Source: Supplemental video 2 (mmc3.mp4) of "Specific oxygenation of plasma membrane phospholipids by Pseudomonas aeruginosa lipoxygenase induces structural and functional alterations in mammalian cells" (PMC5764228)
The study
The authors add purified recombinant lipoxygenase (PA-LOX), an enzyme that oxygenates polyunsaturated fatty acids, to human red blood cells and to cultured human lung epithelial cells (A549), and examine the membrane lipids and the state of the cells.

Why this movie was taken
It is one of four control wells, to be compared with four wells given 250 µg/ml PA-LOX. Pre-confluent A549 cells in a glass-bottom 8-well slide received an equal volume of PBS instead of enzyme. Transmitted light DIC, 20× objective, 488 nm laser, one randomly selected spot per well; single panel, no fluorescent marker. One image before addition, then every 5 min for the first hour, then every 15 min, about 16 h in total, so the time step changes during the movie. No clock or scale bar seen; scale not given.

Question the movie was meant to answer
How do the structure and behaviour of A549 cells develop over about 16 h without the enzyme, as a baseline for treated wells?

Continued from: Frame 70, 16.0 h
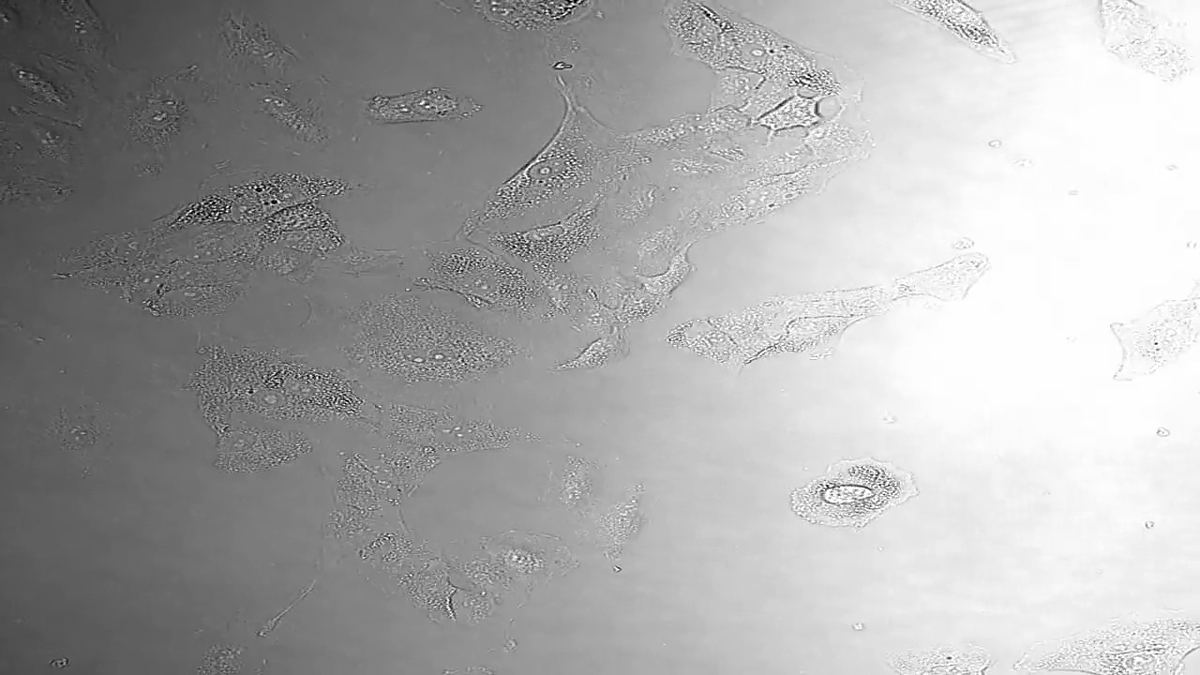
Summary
A549 lung epithelial cells grip the glass through integrin adhesions, spread with actin, and contract with actomyosin; division temporarily reverses spreading. After PBS, the cells stay attached and mostly rework their edges without net travel (labels 0–3.2 h). Early images are only 5 min apart, so that stretch probably lasts little over an hour, and later labels run about 1–2 h ahead of true time. The first division comes at 4.2–4.9 h and the second by 6.3 h. Three more follow in and beside the central islands at 7.2–8.8 h, one at 9.3–10.0 h, a burst of about eight by 13.4 h, and five more by 15.5 h, about nineteen in all. Typically a flat cell gathers and pinches in two within about half an hour to an hour, and its daughters take longer to re-spread and separate. At least one cell gathers and lowers again without dividing, so contraction alone does not mark mitosis. Meanwhile gaps in the islands open and close, some cells crawl and one turns back, and one isolated granule-rich cell stays in place undivided. At 16.0 h the cells remain mostly flat and attached, with one gathered. I saw no clear death.

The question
The movie answers it clearly for this spot, though only partly as a general baseline. Here A549 cells remain adherent, remodel their edges, migrate locally and keep dividing. The 0.0 and 3.2 h frames show no obvious acute damage; 9.3 h shows continued proliferation with a small cell contracting before it divides; 13.4 h shows late cytokinesis and separating daughters; 16.0 h shows continued spreading. Rounding here is usually brief and followed by re-spreading. DIC cannot report lipid oxidation, membrane permeability or early apoptosis, and uneven illumination hides some cells. One field of one well cannot show variability, and the file numbers are a weak guide: the file that would be control video 1 shows blistered, nearly immobile cells from its first frame, while two files that would be treated wells show spread, active cells. Either numbers and conditions do not match or wells differ greatly, so the no-enzyme reading rests on the assumed label, and any enzyme effect needs confirmed labels and counts across wells.

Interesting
1. The isolated granule-rich cell never divides or leaves, yet its granules reorganise from a dense cluster (0.0 h) into a ring around a clear oval centre (16.0 h). Pale bodies at that centre are distinct by 4.4 h and become one thick-rimmed oval late on, so it may be a nucleus, or two, exposed as granules move out; a vacuole is also possible. I am sure of the change, not the cause, which could be quiescence or senescence. Nuclear, lipid-droplet and lysosome dyes, a FUCCI reporter and senescence staining would test this.

2. Smooth, rounded clearings appear in the islands: one opens by 13.0 h beside re-spreading daughters and has nearly closed by 15.1 h, another opens beside the gathering cell at the end. They are probably gaps pulled open by contraction and closed by spreading, less likely vacuoles. Membrane and E-cadherin imaging in 3D, with myosin inhibition, would distinguish these.

3. Several daughters separate along the mother's long axis, and one daughter leaves a long tail that tears off and stays on the glass. Retained adhesions may orient division, as in HeLa cells (PMC4910015), and may later hold a tail more firmly than the cell does; I am moderately sure of the pattern, less of the mechanism. Tubulin and paxillin imaging on micropatterns, with traction measurements, would test it.

